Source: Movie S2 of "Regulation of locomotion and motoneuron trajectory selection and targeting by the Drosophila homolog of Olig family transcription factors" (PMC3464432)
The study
Oli encodes the single fly member of the Olig family of bHLH transcription factors, whose vertebrate members act in nervous system development. Its function in flies was unknown. The authors made deletion alleles of oli and examined the mutants' behaviour and nervous system.

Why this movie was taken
It is part of the first behavioural description of the mutants. It films third-instar larvae of the oliΔ9 genotype, a null allele in which a 1.53 kb deletion removes most of the oli locus, including the sequence encoding the bHLH domain. A separate movie shows wild-type larvae for comparison. According to the methods, larvae were filmed on grape juice plates with a colour video camera on a dissecting microscope. This is a single ordinary colour view, with no fluorescent marker and no labels. Frame interval, clock time and scale are not given; many frames in the file are repeats of the one before.

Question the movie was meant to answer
How do larvae lacking oli move over the substrate?

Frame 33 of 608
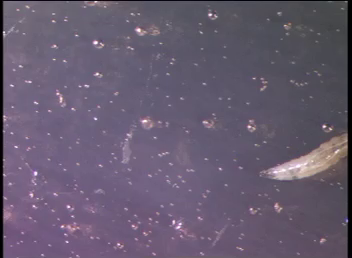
The animal is a third-instar larva without functional oli, a soft tube of repeated segments that moves by pressing its muscular body wall against internal fluid. In wild-type larvae, circuits in the ventral nerve cord activate motor neurons segment by segment. A contraction wave then usually starts at the tail and runs to the head, lifting and advancing each segment in turn, while ventral denticles and the mouth hooks grip the substrate. Sensory neurons in the body wall report each contraction and help the wave move on quickly; brain and thoracic circuits add head sweeps and turns.

Removing a bHLH transcription factor could disturb this chain at several points, from interneurons and motor neurons to muscle, and the movie tests only the outcome: whether waves start, travel the full length and produce forward progress.

Here one larva lies partly in view, its tapered front end, with dark material at the tip that is probably the mouthparts, pointing into open agar and its rear out of view. The front is extended and the trunk gently curved, so the body wall holds a normal-looking larval shape and is not collapsed. A single posture cannot show whether the larva is crawling, pausing or searching, and gives no evidence yet of a defect.

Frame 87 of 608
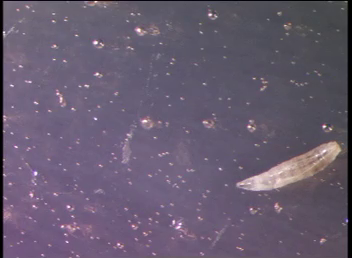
The oli-null larva swings its head a little to one side, yet a contraction wave runs forward along its trunk while the head is held there, so its nervous system can steer and step at once. The head first blunts, then pushes out along the bend with the dark mouthparts against or near the agar. As the mouthparts hold still, forward movement of the body wall starts near the tail and passes segment by segment into the front third. The front then becomes short and blunt, and finally stretches out again along roughly the original heading. By then the tip lies about a quarter of a body length further on, and the tail has come into view, already moving forward again.

This order is a tail-to-head peristaltic stride: probably the mouth hooks anchor the head until the wave reaches it, then release so that the anterior segments extend. Loss of oli therefore neither paralyses the larva nor abolishes the wave; any defect must lie in stride speed, size, regularity or coordination, which one stride without a time scale cannot measure.

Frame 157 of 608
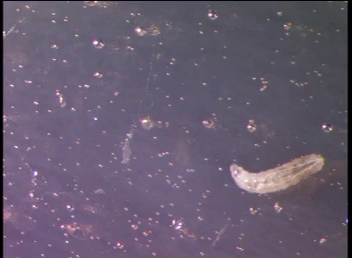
The oli-null larva takes one full stride, sends a second wave forward, then breaks off its run and swings its head sharply to the other side. While the mouthparts stay put, forward movement of the body wall passes from the rear into the front third, and the front thickens with its segment folds standing out. The head then advances by about a sixth of a body length, and the tail follows by slightly less as the next wave starts behind it. That wave reaches the front half, but instead of another thrust the head draws back by nearly a tenth of a body length. The front third then bends away from the trunk by roughly 50 degrees, more at the tip, while the tail holds its place.

The bend probably comes from stronger contraction of thoracic and anterior abdominal muscles on its inner side, with the rear segments anchoring the body. One-sided motor drive is therefore still possible without oli. Wild-type larvae also sweep their heads between runs, so the sweep alone is not abnormal. What ends this run is a switch to turning, not a failure to start a wave.

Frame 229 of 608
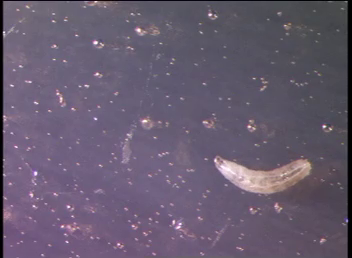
The oli-null larva turns its head sweep into a new heading and begins a stride along it. The front third first stretches from its blunt, sharply bent posture into a slender taper while the tail stays fixed and no wave runs. The bend relaxes into a shallow curve shared along the trunk, and the mouthparts advance by roughly a seventh of a body length. They then hold nearly still while the tail is drawn up by about a tenth of a body length. From there the forward movement of the body wall passes through the bend to the front third, and by the end the front is thicker and blunter but its tip has not moved on.

Probably the inner-side anterior muscles relaxed and fluid pressure extended the head, after which the mouth hooks gripped and contraction of the rear segments launched the wave. The thickening of the front marks its arrival there. Steering and tail-to-head sequencing are therefore both present without oli, although the larva was long in repositioning before this stride.

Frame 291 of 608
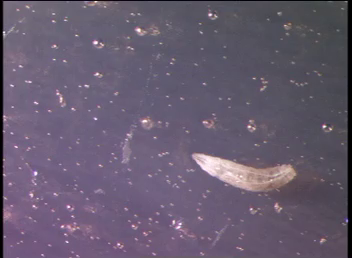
The oli-null larva completes the stride it had begun and starts another on the same heading, so its motor circuits can link successive strides without a head sweep between them. The blunt front first extends by about a sixth of a body length while the tail barely moves. For a short while neither end advances. The rear is then drawn up by about a tenth of a body length, mostly in one step, and forward movement of the body wall passes from it through the trunk to the front, which thickens again. Finally the head begins its next advance and the tail follows slightly.

These are repeated tail-to-head waves: probably the mouth hooks and anterior denticles grip while rear segments shorten, then fluid pressure and anterior contraction push the head out. The trunk bend stays almost fixed on the agar as the body moves through it, so the rear follows the turn made by the head. Here the tail's main contraction starts clearly after the head has landed, a real gap between waves. In normal larvae such gaps lengthen as crawling slows (PMC10409504), so the gap fits slow crawling but is not by itself a defect.

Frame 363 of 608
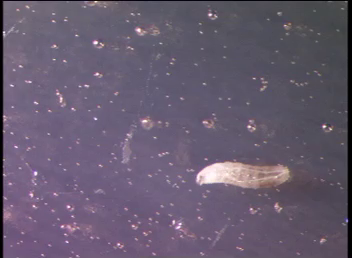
The oli-null larva makes two more forward reaches, but after the second it retracts its head and begins another sideways sweep, so the run ends with no lasting head gain. In the first reach the head advances by about a tenth of a body length with the tail following almost at once, and a wave then travels from the tail to the front while both ends hold still. The head reaches out by another tenth, leaving the body at its longest in the film. The tail is drawn up by only about a twentieth of a body length and slips back by as much, and no wave visibly travels forward from it. The front then shortens and blunts, pulling the head back by about a quarter of a body length, behind where this sequence began, before bending sharply to one side.

Shortening confined to the front fits contraction of anterior segments on both sides after the mouth hooks let go, not a backward wave along the body. Stronger drive on one side probably then produces the bend. Wild-type larvae also end runs this way, but this third sweep after only a few strides suggests that frequent interruption is one limit on travel without oli.

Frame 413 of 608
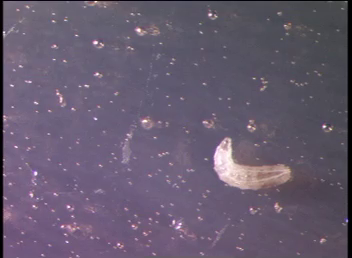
The oli-null larva abandons its head sweep to one side and casts further to the other, so its motor system can bend the front either way. The head first stretches out of the old bend and straightens into a slender taper ahead of the trunk. It then shortens and blunts while crossing the midline, bends to about a right angle, and finally extends along the new direction. The tail stays essentially fixed throughout, so none of this produces forward travel.

Probably the thoracic and anterior abdominal muscles relaxed on the first side and contracted on the opposite side, while the rear segments anchored the body. The last extension resembles the one that preceded the earlier turn and stride, but no stride has begun here.

Wild-type larvae also reject one sweep and try the other side. Still, two sweeps in succession without a stride add support to the idea that interrupted runs limit travel without oli.

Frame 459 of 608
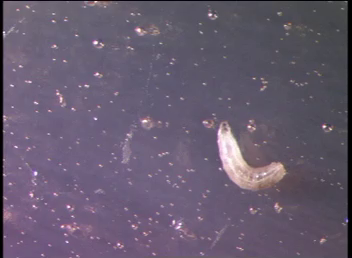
The oli-null larva accepts this second sweep as its new heading and begins to crawl along it, as it did after its first large turn. The front stretches gradually into a taper, carrying the mouthparts forward by about a seventh of a body length while the tail hardly moves. The mouthparts then hold nearly still as the rear is drawn in slightly and curls toward the inside of the turn. The sharp bend behind the head opens into a broad curve nearer mid-body, so trunk segments are starting to follow the head round.

Probably the anterior muscles relaxed, fluid pressure extended the head and the mouth hooks gripped before rear segments began to contract. The pale paired lines along the back, the main tracheal trunks, bow with the shortening rear, which supports real contraction there. A wave has not yet visibly travelled forward. Without oli, then, the larva can still pass from choosing a direction to stepping, but repositioning has cost it much of the recent sequence.

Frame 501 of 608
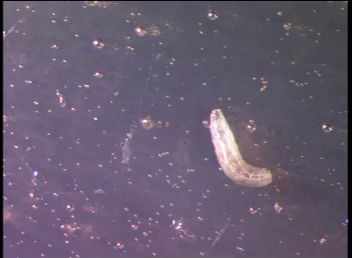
The oli-null larva thrusts its head along the new heading and then sends a contraction wave the full length of its body, so its crawling circuits again pass from turning to stepping. The front first broadens and the mouthparts draw in while the rear stays curled. The head then thrusts forward by about a tenth of a body length, and just afterwards the tail shifts headward and uncurls. No complete tail-to-head wave precedes this thrust; in other larvae the first contraction after a large sweep tends to start near the bend (PMC3156121), which is probably what happened here.

The mouthparts and tail then hold nearly still, but the larva is not resting. Transverse folds and the forward shift of the body wall move from the rear through the bend into the front, while the tracheal trunks straighten behind them as the rear segments relax and lengthen. Only after this wave reaches the front does the head blunt again. Probably the mouth hooks anchor the head during the transit. What looks like a pause between strides is therefore a wave on its way, with total head progress of only about a tenth of a body length.

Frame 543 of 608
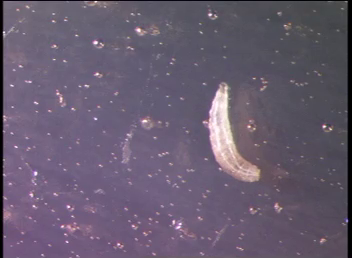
The oli-null larva takes two head thrusts on the same heading, joined by one complete contraction wave, in one of its better runs so far: the mouthparts gain about a quarter of a body length without a head sweep.

The blunt head extends first by about an eighth of a body length, while the rear is still short and curled. The tail is then pulled headward and straightens, with transverse folds bunched in the rear segments. Head and tail hold still for more than half of the interval, yet the band of forward-moving body wall passes from the rear through mid-body to just behind the head. The front blunts as it arrives, and the head again thrusts out, by about a seventh of a body length.

The thrust thus follows a wave's arrival at the front, probably when the mouth hooks release, and the tail's next contraction starts a few frames later. In normal larvae the time from unhooking to tail contraction shrinks towards zero in fast crawling (PMC10409504), so a head that leads its tail fits a slow crawler. Without oli the wave still runs the full body, and its transit fills most of the stride.

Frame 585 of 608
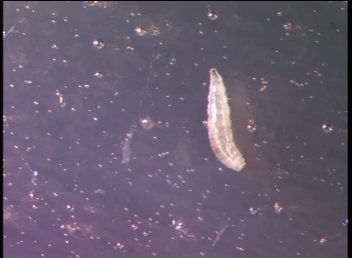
The oli-null larva sends another full wave along its body and takes another step, continuing the longest run seen so far. While the mouthparts hold nearly still, the tail shifts headward by under a tenth of a body length and straightens. Both ends then stay almost motionless, but the body wall between them moves forward in sequence, from the rear through mid-body to the front quarter. The front thickens and blunts as the wave arrives, and the head thrusts into a slender taper, gaining about a seventh of a body length. The tail is drawn up a few frames later, starting the next wave.

Probably the mouth hooks hold during the transit and release when the wave reaches them, letting the anterior segments extend. The whole body, not just the front, ends roughly a sixth of a body length further on. Waves therefore follow one another with little gap here; each simply takes long to travel. This cycle lasts about 40 frames. The wild-type larva in the companion movie repeats its stride every 24 frames and gains nearly a fifth of a body length each time. If both films play at the same rate, this larva's waves are slower and its steps shorter.

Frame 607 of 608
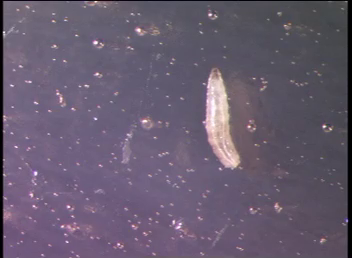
The oli-null larva finishes its step and sends one more wave along its body, which has reached only the front third when the film ends. The mouthparts hold almost still, probably gripping the agar, while the tail first swings in behind the trunk. The rear then lengthens and narrows, and the tracheal trunks straighten along it, as the posterior segments relax behind the wave. Head and tail look motionless for the rest of the interval, but forward movement of the body wall passes through mid-body, and the front has just begun to thicken.

No head thrust follows, yet none is due: the two previous cycles each took longer than the time left after the last thrust. This ending is therefore no sign of a stalled or delayed wave. Across the movie, this larva without oli can sweep, steer and drive complete tail-to-head waves, but sweeps, slow waves and short steps limit its travel. Whether the cause lies in central circuits, motor neurons, muscle or sensory feedback, this movie alone cannot show.

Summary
A fly larva crawls when ventral nerve cord circuits drive body-wall muscles in a tail-to-head sequence against internal fluid, while mouth hooks and denticles grip the agar. Brain and thoracic circuits add head sweeps that choose direction.

This oli-null larva made a small head sweep but sent a wave forward and advanced about a quarter of a body length (frames 33–87). It took another stride, then bent sharply (157), took that bend as a new heading (229) and linked further strides to it (291–363). It then retracted its head and began another sweep (363), which it abandoned for the opposite side (413). From 459 it crawled along that heading (501–585), with one more wave still travelling at the end (607).

Body-wall movement can be followed from tail to head in these strides. When head and tail look still between thrusts, a wave is usually passing along the trunk. The head ended only a little over one body length from where it started.

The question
The movie answers in part. A larva without oli moves by complete tail-to-head waves, each followed by a head thrust (87, 157, 501–585). It also sweeps to both sides (363–413) and turns its heading by roughly a right angle (33 against 607). Travel is slow for three visible reasons: sweeps that bring little progress (157–197, 363–457), waves that take long to pass, and short steps.

In the wild-type companion movie, one larva strides every 24 frames or so, gains nearly a fifth of a body length each time, makes no large turn, and covers about 1.9 body lengths in 264 frames. In its best run the oli-null larva needs 36–40 frames per stride and gains about a seventh. If both films play at the same rate, it crawls about half as fast in that run, and over the whole film its net travel per frame is about a quarter. That comparison rests on one animal each, without a time scale, and repeated frames in the file could distort it. Which cells are responsible is not shown.

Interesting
1. In the straight run (501–607) waves follow one another with little gap, but each takes about one and a half times as many frames to reach the head as in the wild-type movie. Normal larvae change pace mainly through the gap between waves (PMC10409504), whereas silencing sensory feedback neurons slows peristalsis (PMC3247229). Poor feedback or weak segment-to-segment drive is therefore a guess. Confidence is moderate for the long transit and low for the cause. Calcium imaging in isolated nerve cords and intact mutants, with oli restored in selected neurons, would test it.

2. Its head thrusts a few frames before its tail moves (543, 585), while the wild-type larva's head and tail move almost together. In normal larvae this delay shrinks towards zero at high speed (PMC10409504), so it may simply reflect slow crawling, and the bent trunk may add to it. Confidence is moderate for the order and low for its meaning. Comparing mutants with wild-type larvae crawling equally slowly would separate these.

3. Both large turns it accepted went to its right (229, 459), while leftward sweeps were not kept (33–87, 363–413). This could reflect a turning bias or asymmetric motor drive, but so few turns easily arise by chance, so confidence is very low. Tracking many mutant and wild-type larvae on uniform agar would settle it.

